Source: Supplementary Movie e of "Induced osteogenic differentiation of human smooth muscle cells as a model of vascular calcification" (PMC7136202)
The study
The authors culture primary smooth muscle cells from a healthy coronary artery (donor ID1) and from diseased human arteries (ID2 to ID6) in different media. They compare marker expression, contractility, proliferation and response to osteogenic stimulation.

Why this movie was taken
It belongs to the contraction assay, in which cells are stimulated with 10 µM carbachol and filmed at 37 °C and 5% CO2 for about 15 min. Movies a to f show cells in their own expansion medium; by order, this is most likely donor ID5 (a pathologically altered artery) in M199 medium, but the caption does not name the donor. Single panel, transmitted light, greyscale, no fluorescent marker. The printed clock runs from 00:00:00 to 00:14:04 (h:min:s), with about 20 distinct images. Exactly when carbachol was added relative to the first frame is not stated. Scale bar 250 µm.

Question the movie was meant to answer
Does the area or shape of individual cells change during carbachol stimulation, and if so, in which cells and by how much?

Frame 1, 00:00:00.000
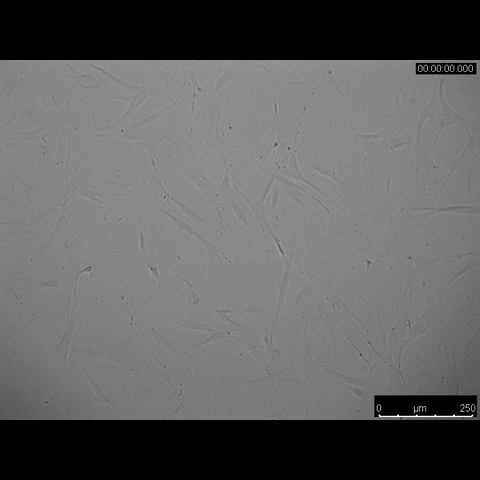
These are human arterial smooth muscle cells, probably from a diseased artery, pulled out of the vessel wall and spread singly on a flat dish. In the wall, such cells set vessel calibre. In responsive smooth muscle, carbachol activates muscarinic M3 receptors, and Gq signalling releases stored calcium. Calcium-calmodulin then switches on myosin light-chain kinase, while RhoA/ROCK restrains the opposing phosphatase. Myosin pulls on actin bundles anchored at focal adhesions, so a cell shortens or loses area only if that pull overcomes its adhesions and stiffness. The assay therefore tests whether these cells kept the receptors and contractile machinery that smooth muscle often loses in culture.

At the clock's zero, the cells are adherent and extended. The culture is subconfluent, with slender spindles, some drawn into processes well over 100 µm long, among broader, branched cells so thin that their edges barely stand out in transmitted light. This mix suggests varied spreading and perhaps varied phenotype, but shape alone cannot show which cells are contractile. I see no widespread rounding or retraction, although single tapered tails could reflect earlier migration. Because the time of carbachol addition is unknown, this frame is a reference shape, not necessarily an unstimulated baseline.

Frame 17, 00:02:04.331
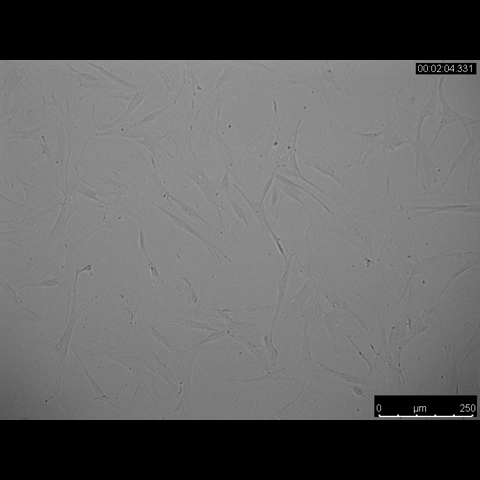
One slender smooth muscle process pulls back during these first two minutes, while most of the culture holds its shape. Beside a rounded cell-free gap, its dark, thickened end slides about 16 µm toward the branched stem it joins, some 12 µm of this in the first minute. The bead on the parallel spindle next to it stays put, so this is not drift or focus. A fast start that then slows suits elastic recoil after an adhesion gives way. Fibroblasts retract narrow tails just as abruptly, apparently rather passively once adhesions release (PMC10881163). Carbachol-driven tension could also have broken a weak anchorage, but cultured vascular smooth muscle cells change area somewhat even in plain medium (PMC6449838).

The long spindles near the centre keep their forked tips and far ends in place, and the broad, branched cells show no clear rounding. In freshly isolated smooth muscle, shortening usually follows an agonist within tens of seconds to a few minutes. If carbachol was already present, the culture as a whole made no fast, large response. Loss of receptors or contractile proteins in culture, tension held isometrically by adhesions, or late addition of the drug remain possible.

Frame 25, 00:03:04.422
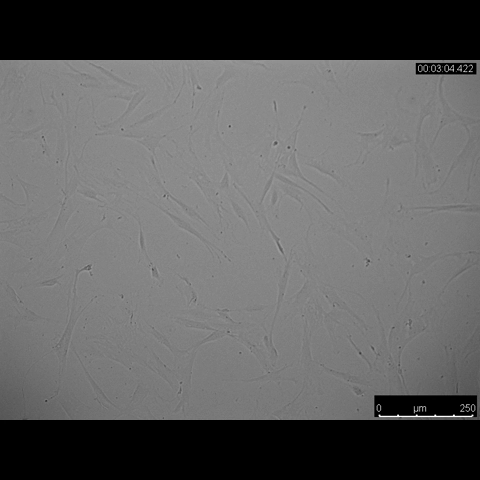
A second small smooth muscle cell shifts between two and three minutes, while the long cells stay still. The compact cell carrying dark beads, left of the forked spindle, moves its rear about 4 µm away from the slender spindle behind it. That is quick beside ordinary crawling, in which cultured smooth muscle typically covers only tens of micrometres per hour, so release of a rear adhesion is a likely cause. The retracting process by the cell-free gap goes on creeping in the same direction, now at roughly 3 µm per minute, as a recoil slowed by drag and remaining adhesions would.

The forked spindle near the centre spans roughly 270 µm, so even a 10% contraction would pull its ends together by about 27 µm. Both ends stay in place relative to its neighbours, which argues against a contraction of anything like that size. The broad, thin cells are less informative, because their faint margins could hide a small loss of area. If carbachol is already present, the initial calcium-driven phase has probably passed without general shortening. A slower ROCK-dependent response, or tension held by the adhesions, remains possible.

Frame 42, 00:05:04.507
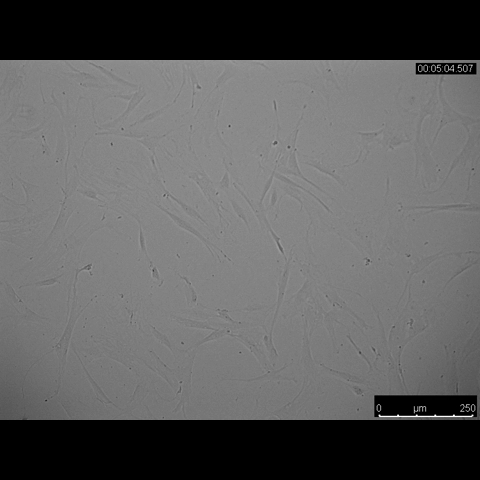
Small local movements continue to five minutes, but the smooth muscle culture still shows no general contraction. The compact, bead-bearing cell has now moved about 10 µm from its starting place, roughly 4 µm of it since three minutes. The retracting process by the cell-free gap has drawn in another 6 µm or so, at a steady, slower pace than its first jump. By contrast, the central forked spindle and its slender neighbours keep their ends in place, and the branched cells stay spread between the same attachment points. The tapered tail of the small spindle among the left-hand branched cells changes in contrast, but its tip moves only a few micrometres, so I read no substantial protrusion there.

In intact smooth muscle, ROCK and protein kinase C sustain force after the calcium peak by holding myosin phosphatase down. If carbachol was present from the start, that phase should be under way. Both moving cells began moving earlier and neither accelerates, so they do not look like a delayed, culture-wide response. Local adhesion turnover, perhaps aided by added tension, fits better. For the still majority, low M3 or contractile protein levels, or tension held by firm adhesions, cannot be separated by outlines.

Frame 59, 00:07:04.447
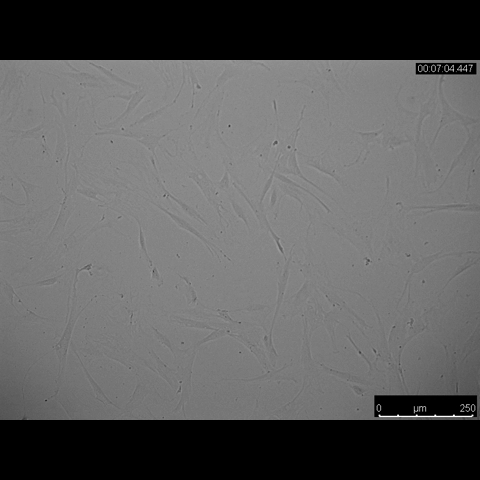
The long smooth muscle cells again show no measurable shortening between five and seven minutes, while the same small cells keep changing. The process by the cell-free gap draws in about another 5 µm, and the compact, bead-bearing cell edges forward by about 2 µm. Behind that cell, the thin process of the neighbouring slender spindle begins to thicken along its length while the spindle's body and far end stay put. Cytoplasm is probably flowing into the process, which is reshaping or slow spreading, the opposite of shortening. Elsewhere the forked spindle and the left-hand branched cells hold their lengths, bends and attachment points.

No cell visibly rounds up fully, blebs or detaches, so the culture does not look acutely injured. If carbachol has been present throughout, a late first contraction across the culture is becoming less likely: in other cells, stimulated M3 receptors are phosphorylated within minutes and their signalling can decline. Low responsiveness or isometric tension still fits the majority. A traction assay or calcium imaging would be needed to tell these apart, and small changes in the broad, faint cells could go undetected.

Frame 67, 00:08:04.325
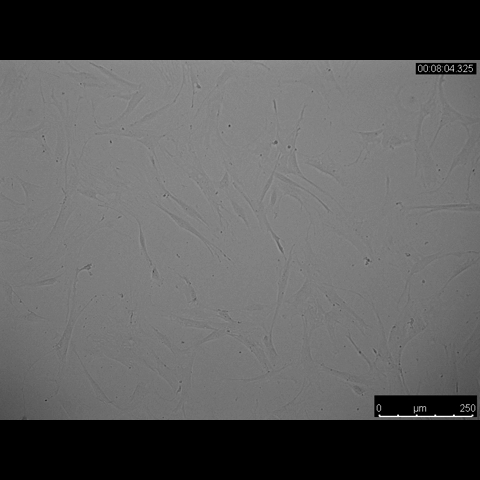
Most smooth muscle cells still hold their shape at eight minutes, with no measurable shortening or rounding. The cell beside the rounded cell-free gap keeps the same inward-curving edge and attachment points, and the parallel spindle next to it keeps its length. The exception there is the retracting process, which gains another 2 µm or so toward its stem. Thin margins have faded across the whole field, which reads as a focus change, not loss of cell area.

The curved edge is informative. In other adherent cells, an edge bows inward between focal adhesions because cortical myosin pulls it in while peripheral actin bundles resist, so this cell is probably already under resting tension. Its steady curve suggests no large change in the balance between those two forces, even though a process close by is giving way. That contrast fits failure of one weak anchorage better than a strong pull by every cell in the group. If carbachol raised tension and resistance together, however, the curve could stay the same, so an isometric rise in force is not excluded.

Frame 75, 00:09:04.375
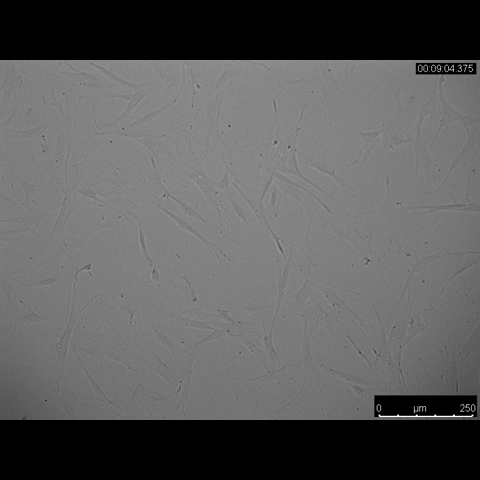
Most smooth muscle cells again hold their length and attachments at nine minutes; the retracting process by the gap moves only another 1 to 2 µm, so its recoil is nearly spent. Thin margins and fine processes that had faded a minute ago reappear in the same places among the broad, faint cells. This supports a focus change as the cause of the fading, because a cell that had truly retracted would probably need longer than a minute to respread along exactly its old outline.

The cluster of spindles in the upper centre adds a further check. Two slender cells appear to meet or overlap near their tips, and both that meeting point and their far ends stay in place. If they are mechanically coupled, a strong pull by one cell alone should drag the contact toward it, unless adhesion to the dish holds it there. I see no such shift, which argues against a large, unequal contraction in this pair. Balanced or adhesion-held tension remains possible, as does weak responsiveness to carbachol.

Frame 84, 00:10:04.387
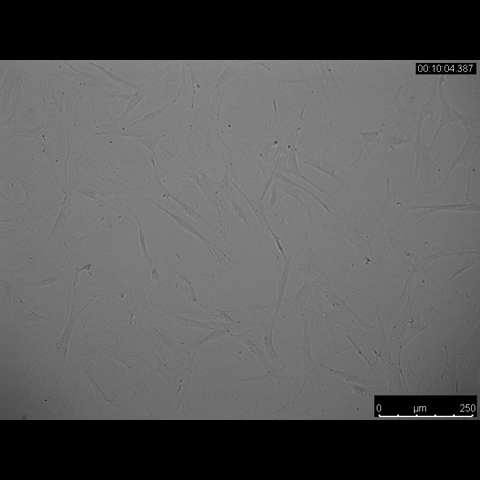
The clearly outlined long smooth muscle cells still show no measurable contraction at ten minutes. The curved edge by the cell-free gap and the parallel spindle beside it keep their positions, and the central forked spindle keeps its length. The retracting process near them creeps about 2 µm further, too slowly for a new burst of pulling. Some thin margins change in contrast while cell ends stay put, so I read no gain or loss of area from them.

The vessel wall offers one other explanation for a weak muscarinic response. In intact arteries, muscarinic agonists also act on endothelium, whose nitric oxide relaxes smooth muscle and can mask direct constriction. These are isolated smooth muscle cultures with no recognisable endothelial sheet, so that masking is unlikely here. If carbachol is present, low receptor or contractile protein levels, or tension held by adhesions, remain likelier. A receptor-independent stimulus such as a calcium ionophore would help: shortening would point to a signalling deficit, although continued stillness would not distinguish weak machinery from firm adhesion.

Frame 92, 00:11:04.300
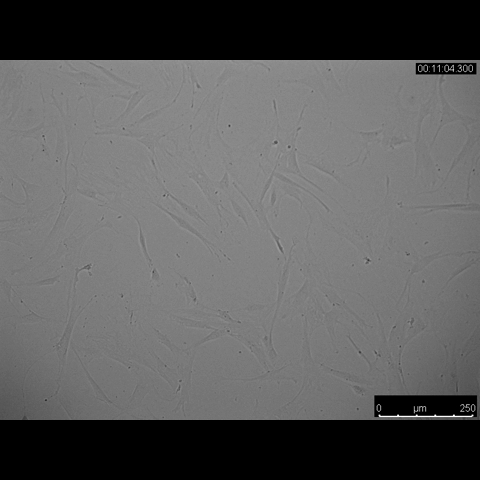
The long smooth muscle cells still show no measurable contraction at eleven minutes. The central forked spindle keeps both ends in place, and by the cell-free gap the curved edge, the parallel spindle and the branched cell hold their spacing. Between them the retracting process is now close to its stem, having drawn in about 36 µm since the recording began. In the pair left of the forked spindle, the slender cell's process toward the compact cell is clearly thicker than it was earlier, which still reads as slow filling with cytoplasm, not contraction. Other faint margins become easier to see while neighbouring cell ends stay put, which fits a focus change revealing very flat cytoplasm.

Loss of the drug is an unlikely reason for the general stillness. Carbachol, unlike acetylcholine, resists cholinesterases, so if it was added early, it should still be present. Receptor desensitisation could have ended a brief early response, and the one fast retraction did come in the first minute, but a single process is weak evidence that carbachol drove it. Weak muscarinic coupling, weak contractile machinery or tension held by adhesions remain the main possibilities for the other cells.

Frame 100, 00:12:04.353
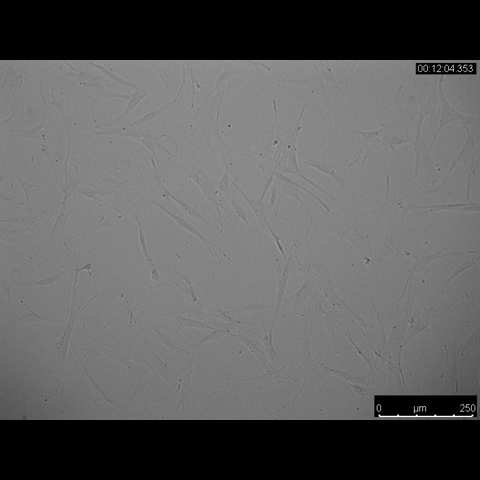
The long smooth muscle cells still show no measurable contraction at twelve minutes, and the retracting process by the cell-free gap has almost run into the branched stem it joins. The cell with a two-pronged tail nearby keeps the spread between its prongs, and the curved edge and the parallel spindle hold their ends. The tailed cell's margins change in contrast while the thin arc across the gap partly fades. Contrast changes in neighbouring cells without displacement fit a focus shift over cytoplasm of different thickness, not one cell contracting as another spreads.

A forked tail is a sensitive place to look, because each prong probably ends at its own adhesions. If myosin pull exceeded the weaker anchorage, that prong should slip toward the cell body while the other held. Neither does, so any added tension here stayed below what the adhesions can bear. The nearby process shows what slipping looks like in this culture, which makes the steadiness of the prongs more convincing. That steadiness is compatible with a modest isometric response or with none, and outlines still cannot separate the two.

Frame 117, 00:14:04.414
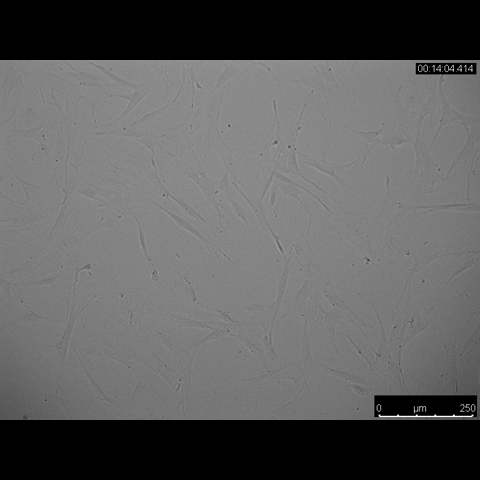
The smooth muscle cells end the recording with their long members uncontracted but with one fresh change of shape. The long, narrow cell below the centre spans about 280 µm, so a 5% shortening would draw its ends together by about 14 µm; its tip and its foot stay within a few micrometres. At its hooked tip, however, dark ridges appear between 12 and 14 minutes and lengthen to nearly 20 µm, where no such line was seen before. Neighbouring margins do not sharpen with them, so focus is a poor explanation. They are probably a membrane fold, ruffle or new protrusion, from this cell or from the thin one it overlaps.

Over the 14 minutes, most clearly outlined cells keep their length, and a small loss in the broad, faint cells cannot be excluded. A few small cells do change: one slender process draws in by about 40 µm, and one compact cell shifts by about 17 µm. These movements are scattered, differ in timing and direction, and are not shared by their neighbours, so they look more like adhesion release and local crawling than a common response. Low receptor or contractile protein levels, or strong adhesion to the rigid dish, would explain the still majority. The result shows little visible shortening, not absence of force.

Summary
Arterial smooth muscle cells set vessel calibre by pulling actin bundles with myosin against their anchorages. In responsive smooth muscle, carbachol acts through muscarinic receptors, calcium and myosin light-chain kinase, and ROCK helps sustain the force. A cultured cell shortens visibly only when this pull overcomes its adhesions and stiffness.

At 00:00 the cells are already spread as slender spindles, some with forked tails, among broad, very flat cells. Most hold their shape to 14:04: the central forked spindle, about 270 µm long, and the long narrow cell below it keep their ends within a few micrometres once the roughly 6 µm field drift is removed. A few small cells do move. Beside the rounded cell-free gap, a slender process draws in by about 12 µm in the first minute and about 40 µm by 12:04, slowing as it goes. Left of the forked spindle, a compact bead-bearing cell shifts about 17 µm, mostly between 02:04 and 07:04, and the spindle behind it thickens its process from about 07:04. New ridges form at the long cell's hooked tip after 11:04. Thin margins fade and return together, which is a focus effect. I see no general rounding, blebbing or detachment. Most cells therefore add little force, or their adhesions bear it.

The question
The movie answers the question partly. Most clearly outlined cells show no sizeable change in area or shape; shortening of even 5% would have shown in the long spindles. The clearest inward movement is the retracting process by the gap, followed by the shift of the compact cell. Both are local, and neither can be assigned to carbachol: tails of migrating cells also retract abruptly when adhesions release (PMC10881163), and cultured vascular smooth muscle cells fluctuate in area without a constrictor (PMC6449838). The stillness is not a limit of the assay, because in Supplementary Movie a, at the same magnification, many cells draw in and round up within minutes. Area change in the broad, faint cells remains unresolved. Without a known addition time, an untreated control or a force measurement, the movie cannot exclude an earlier contraction or an isometric response.

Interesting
1. One process retracts fast at first and then ever more slowly. It could be elastic recoil after an adhesion fails, active myosin contraction, or a swelling or attached particle sliding along the process. I am sure of the movement and favour adhesion release, with moderate confidence. Imaging labelled focal adhesions and membrane before and after carbachol, with and without a ROCK inhibitor, would separate these.

2. Several slender processes carry dark, beaded swellings. Those on the forked spindle stay within about 3 µm for 14 minutes, while others travel with the cells that move. They could be organelle-filled varicosities, remnants of tail retraction or attached debris. I am confident of the difference but unsure of their identity. Membrane and mitochondrial dyes with higher-magnification imaging would help; calcium-mineral staining could check for deposits, which this movie cannot identify.

3. Ridges appear at the hooked tip of the long cell between 12:04 and 14:04. They could be a ruffle or fold, a new protrusion, or movement of the thin cell it overlaps. I am fairly confident they are new structure, but not which cell makes them. Filming for longer with focus lock and a membrane label, with and without carbachol, would show whether such events become more frequent after the drug.

